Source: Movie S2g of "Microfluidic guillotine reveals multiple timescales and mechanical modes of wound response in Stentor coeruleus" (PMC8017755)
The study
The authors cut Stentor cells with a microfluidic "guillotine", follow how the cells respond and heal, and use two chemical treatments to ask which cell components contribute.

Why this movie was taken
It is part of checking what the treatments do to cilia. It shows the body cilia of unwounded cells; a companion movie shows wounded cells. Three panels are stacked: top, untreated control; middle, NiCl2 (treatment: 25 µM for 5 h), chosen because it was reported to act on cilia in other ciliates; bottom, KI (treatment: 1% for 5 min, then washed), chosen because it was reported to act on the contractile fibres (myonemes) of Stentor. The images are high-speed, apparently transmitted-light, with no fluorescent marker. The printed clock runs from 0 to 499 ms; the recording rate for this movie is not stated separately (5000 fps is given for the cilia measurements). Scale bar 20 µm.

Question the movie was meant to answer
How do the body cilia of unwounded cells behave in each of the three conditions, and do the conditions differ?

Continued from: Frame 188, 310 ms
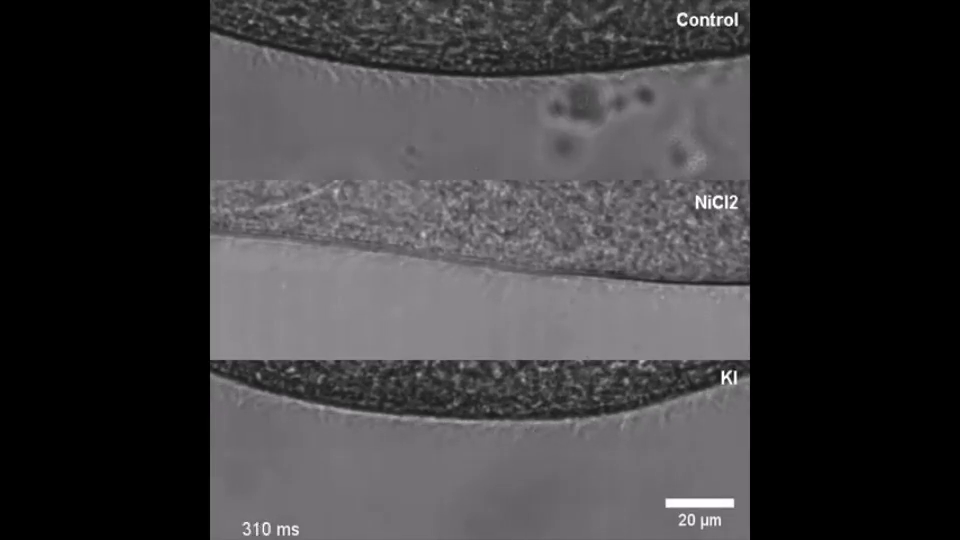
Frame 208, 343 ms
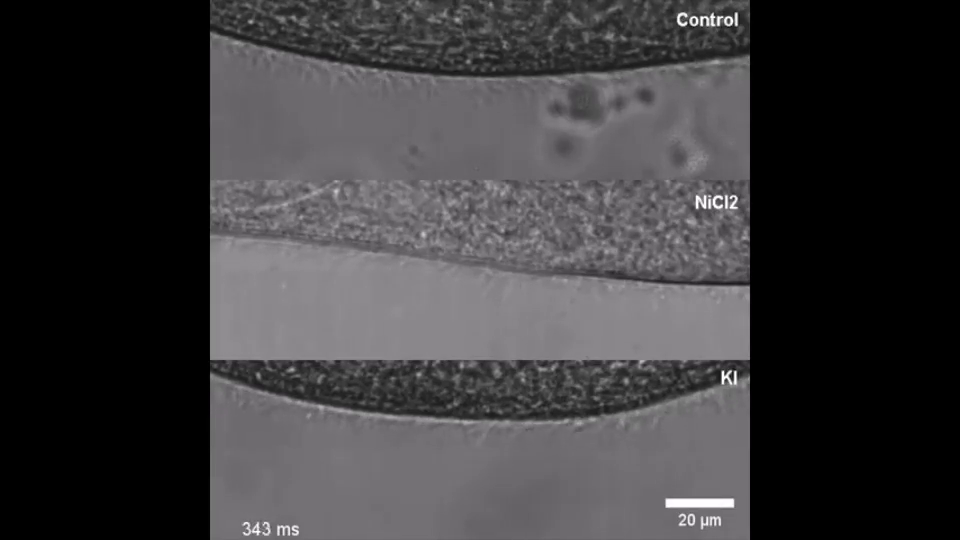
KI cilia at the base of the rising margin hold their extension rather than completing a stroke. The two upright hairs of 310 ms are still there at 320, 333 and 343 ms, leaning slowly and thickening into small tufts at their tips, so each site has stayed extended for about 40 ms. One or several cilia at a site could produce this, but either way nothing here resembles a full extension and recovery at 25-30 Hz. Cilia nearest the lowest part of the cell become more distinct from about 330 ms, while those on the upper end shorten. Neighbouring groups thus change independently, and no travelling wave can be followed.

Control cilia on the descending flank are boldest at about 311-316 ms and become finer by 341-343 ms, consistent with part of the group bending back toward the surface. The nearby particle drifts about another 0.7 µm, so slow local flow probably continues.

NiCl2 projections and the speck outside that cell remain fixed, still consistent with sustained arrest.

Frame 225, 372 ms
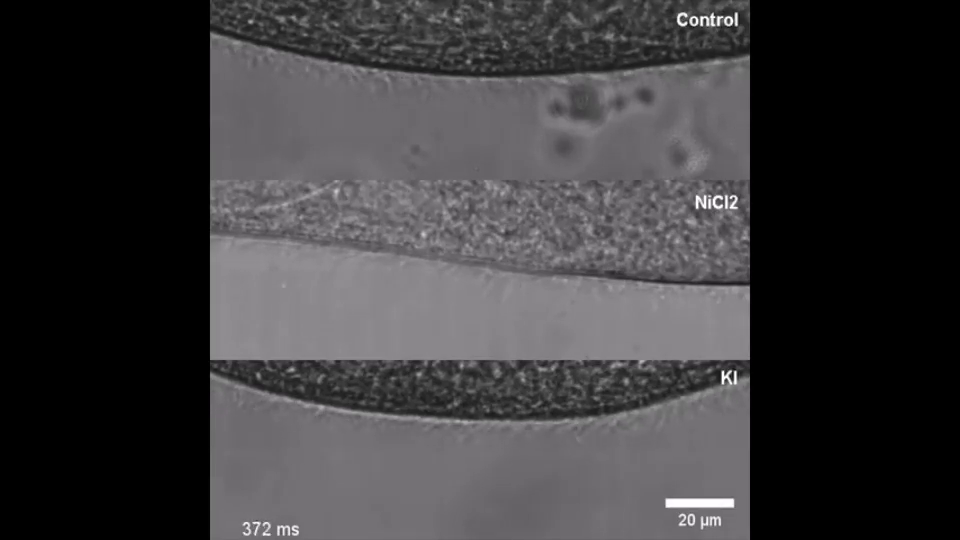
KI cilia on the rising margin change from held extension to a new arrangement. The basal tufts of 343 ms shorten by about 355 ms, slanted hairs emerge by 362 ms, and by 366-372 ms long, separate cilia project along much of the margin, with one near the base reaching well out from the surface. Base and middle cilia now extend together, whereas those at the upper end are short, so phases along the cortex still differ. The base had been extended for some 40 ms before this brief shortening, so the interval between prominent stages is not a stable beat period.

Control cilia on the descending flank keep changing slant. Many look lower and less separate by 372 ms, while a hooked hair becomes distinct farther down the flank from about 366 ms. No period is readable. The nearby particle drifts about 0.6 µm, consistent with slow local flow.

NiCl2 projections and the outside speck remain fixed, extending the apparent arrest past 370 ms.

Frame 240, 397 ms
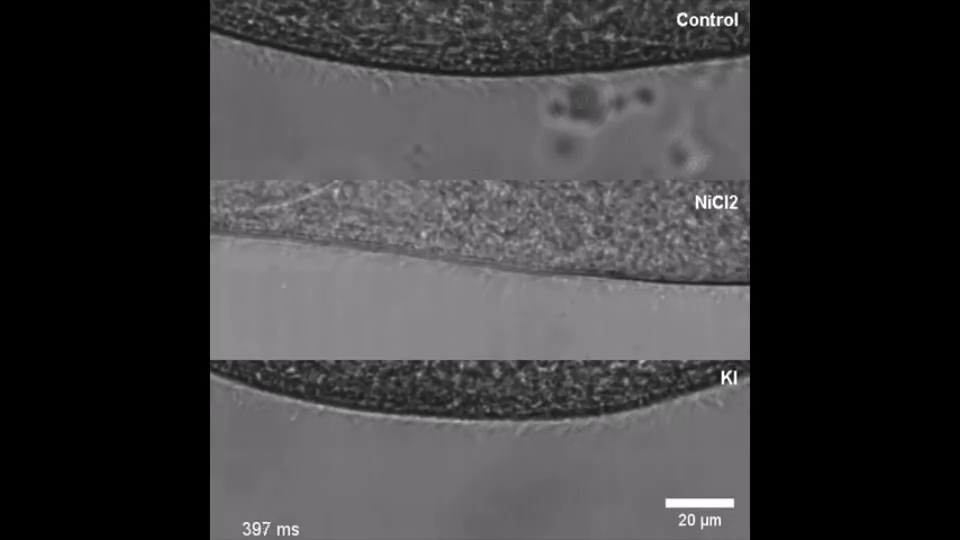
KI cilia on the rising margin move from near-simultaneous extension into recovery, but not all together. The long hairs along the base and middle at 372-376 ms shorten to a fine fringe by 386-393 ms. Cilia at the upper end gather into a small tuft from about 386 ms and stand out by 391-397 ms, while those near the lowest part of the cell also project again and the stretch between stays low. Two extended groups flanking a recovering one fit phase-lagged, possibly metachronal beating, though no travelling wave can be followed.

Control cilia on the descending flank include one hooked hair that keeps almost the same posture from 372 to 397 ms while finer cilia above it change slant. Some control cilia are therefore holding still as others bend. The nearby particle drifts about 0.7 µm.

NiCl2 projections and the outside speck remain fixed, so the apparent arrest now spans nearly 400 ms.

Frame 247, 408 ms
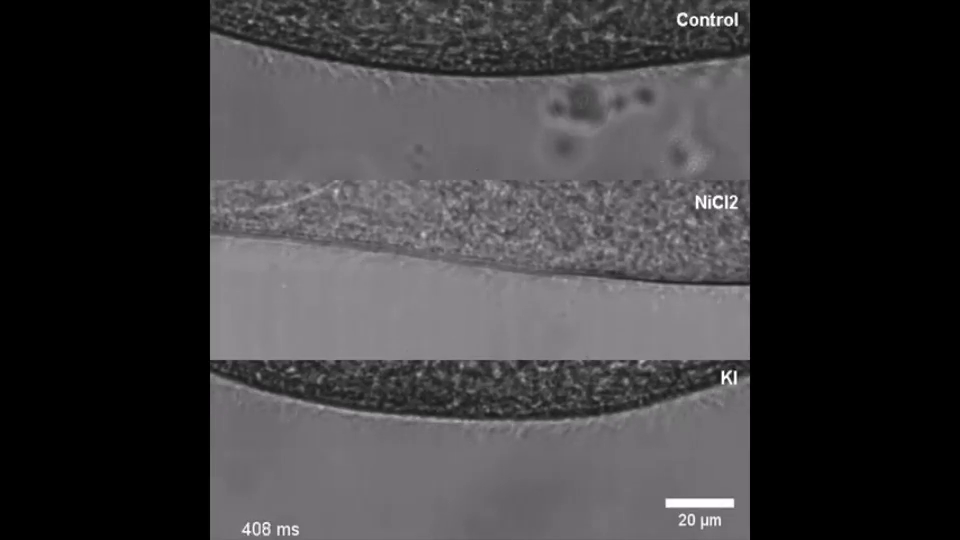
KI cilia on the stretch that was low at 397 ms start to extend again. From about 401 ms a few nearly upright hairs stand out partway up the rising margin, while the base remains short. The cilia at the upper end stay out and change slant, and those near the lowest part of the cell remain extended but shift posture. The low stretch thus begins to fill while both flanking groups are still out, which again shows overlapping phases but gives no wave direction. The picture is refreshed at about 397-402 ms, so the exact moment of appearance is uncertain.

Control cilia on the descending flank change little in these 11 ms. The hooked hair keeps its curve, and a slanted hair farther up the flank becomes clearer. The nearby particle moves about 0.4 µm, in line with its earlier pace.

NiCl2 projections and the outside speck stay fixed. This interval is short, but the projections come through another refresh unchanged, which supports arrest.

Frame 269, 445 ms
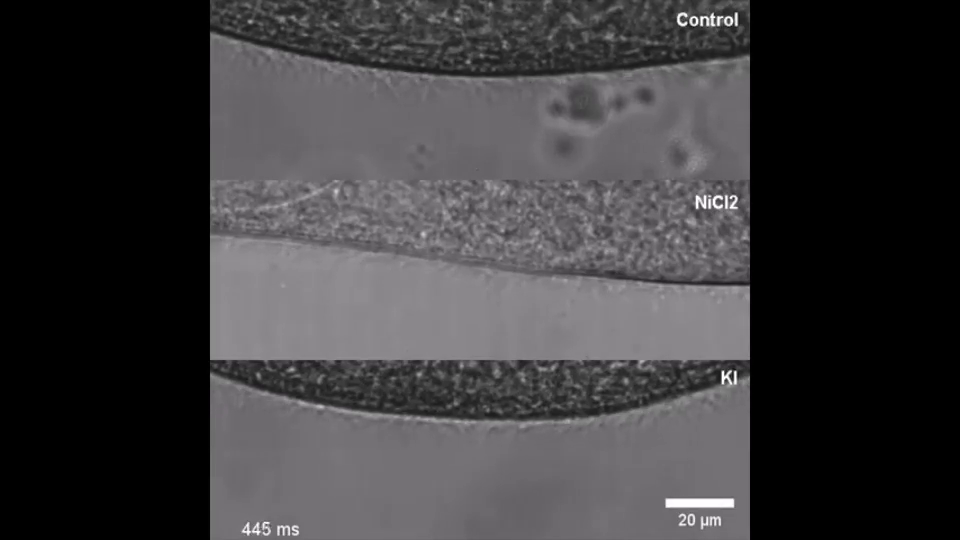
KI cilia partway up the rising margin complete the extension begun at 401-408 ms and pass into recovery. Nearly upright, slanted hairs are most distinct there around 416-426 ms, then give way to a finer, lower fringe by about 431-445 ms. The base stays low throughout, whereas cilia at the upper end remain prominent to 445 ms. Those nearest the lowest part of the cell, extended at 408 ms, become less distinct by 445 ms. Separate stretches of the cortex thus extend and recover at different times, as in phase-lagged beating without overall synchrony.

Control cilia keep bending. Hairs on the upper part of the descending flank are most prominent at about 420 ms and then become finer, while the hooked hair lower down is still extended at 441 ms. The nearby particle drifts about 0.7 µm, so slow flow probably continues.

NiCl2 projections and the outside speck stay fixed, extending the apparent arrest to nearly 450 ms.

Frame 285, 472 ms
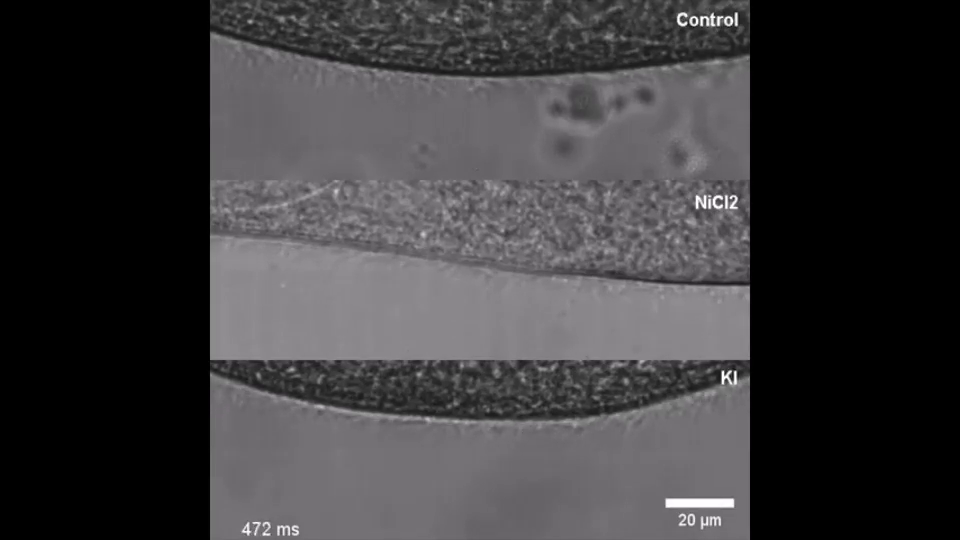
KI cilia near the base of the rising margin make another extension. One exceptionally long, thin cilium stands nearly upright there from about 453 ms to 461 ms and is shorter by 466 ms; by then a slanted pair is distinct at the same place and lasts to 472 ms. Cilia at the upper end, prominent at 445-460 ms, become lower by 472 ms, and those nearest the lowest part of the cell are briefly distinct around 455 ms. Bending therefore continues after KI, with each stretch on its own timing.

Control cilia also exchange postures along the descending flank. The hooked hair of 441-445 ms becomes less distinct, and shorter, more slanted cilia stand out higher up by 472 ms, as expected if neighbours are out of phase. The nearby particle drifts about 0.7 µm, consistent with continuing slow flow.

NiCl2 projections and the outside speck stay fixed, extending the apparent arrest beyond 470 ms.

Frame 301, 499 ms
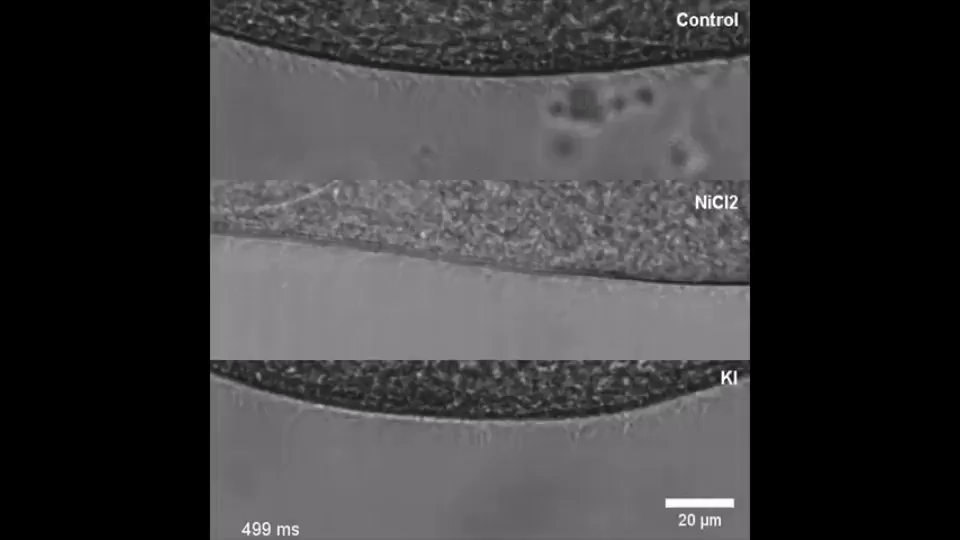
KI cilia near the base of the rising margin extend once more, so they remain motile to the end of the movie. A small V-shaped tuft forms there by 481 ms, is most prominent at about 486 ms, and is thinner and more separate by 496 ms, while a slanted group farther up holds its posture and the upper end stays low.

Control cilia on the descending flank are still fine and short at 491 ms. The longer hairs seen at 499 ms appear only as the whole picture is redrawn in the last frames, so their extension is not secure. The nearby particle drifts a little under 1 µm.

NiCl2 cilia show no stroke; their fringe and the outside speck look fainter only in that redrawn frame. Over 500 ms, nickel-treated cilia remain present but apparently arrested, as expected if nickel blocks axonemal dynein, which other work on Stentor, Tetrahymena and Paramecium has proposed (PMC11018760). KI leaves ciliary bending active. Neither the control nor the KI fringe settles into a readable rhythm, and with one cell per condition a modest effect of KI on rate cannot be excluded.

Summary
Body cilia stand in rows on the *Stentor* cortex. From work on cilia generally, axonemal dyneins slide microtubules to bend each cilium, and neighbours beating at shifted phases push water along the cell. In the control, cilia changed slant and extension throughout: hairs extended from about 200 to 240 ms, for example, were fine and low by 291 ms, and others stood out from about 301 ms. A particle 23-24 µm from this flank drifted about 11 µm over the movie, consistent with ciliary flow. In the KI cell, groups on the rising margin also extended and shortened repeatedly, with neighbouring groups out of phase. Both fringes lost half of their changing pattern in about 15 ms, yet single sites could hold one posture for 40 ms. Neither showed a regular beat period. The NiCl2 cell kept short projections at fixed sites for nearly 500 ms, so its visible cilia appear arrested but not lost entirely. All three margins stayed in place, so the movement seen was ciliary rather than whole-cell contraction or swimming.

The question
The movie answers this partly. Control and KI cilia move, while no stroke is visible in NiCl2. Comparing about 103, 203, 303 and 403 ms, the NiCl2 fringe is almost the same picture (correlation 0.93-0.96), whereas the control (0.58-0.70) and KI (0.55-0.61) fringes have been rearranged. This fits nickel impairing ciliary bending and KI sparing it; nickel has been reported to inhibit axonemal dynein in Stentor and other ciliates (PMC11018760). It does not show whether KI changes beat rate or stroke shape, because neither cell yields a period. The NiCl2 fringe is faint enough to hide small strokes, image compression limits fine detail, and there is one cell per condition. Whether KI disabled myonemes is not tested here.

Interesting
1. The control particle moves steadily, about 23 µm/s, without obvious back-and-forth motion, whereas a speck beside the NiCl2 cell moves no more than about 0.5 µm in the whole movie. Out-of-phase beating may smooth the control flow at this distance, and arrested cilia may drive none, though the speck could be stuck. I am fairly sure of the drift, less of its cause. Tracer beads around control, NiCl2 and KI cells, with cell-free chambers for background flow, would test it.

2. Body cilia show no rhythm here, although the membranellar cilia of an untreated cell in a companion movie beat every 42 ms or so (about 24 Hz). Two upright KI sites, for instance, stay extended from 300 to about 346 ms. Body cilia may beat intermittently, as reported in regenerating Stentor (PMC7017328), or overlapping rows and compression may hide fast strokes. My confidence is low to moderate. Uncompressed, full-rate recordings of single cilia in control and KI cells would separate these and show any metachronal wave.

3. NiCl2 cilia look shorter and fainter than control cilia. They may stall in a bent, surface-hugging posture, or some may be shortened or lost; focus could also explain it. In a companion movie, NiCl2-treated membranelles stand upright with no such 42 ms rhythm, which favours arrest over loss for that band. My confidence for body cilia is low. Focus series, tubulin staining and washout would distinguish reversible arrest from loss.

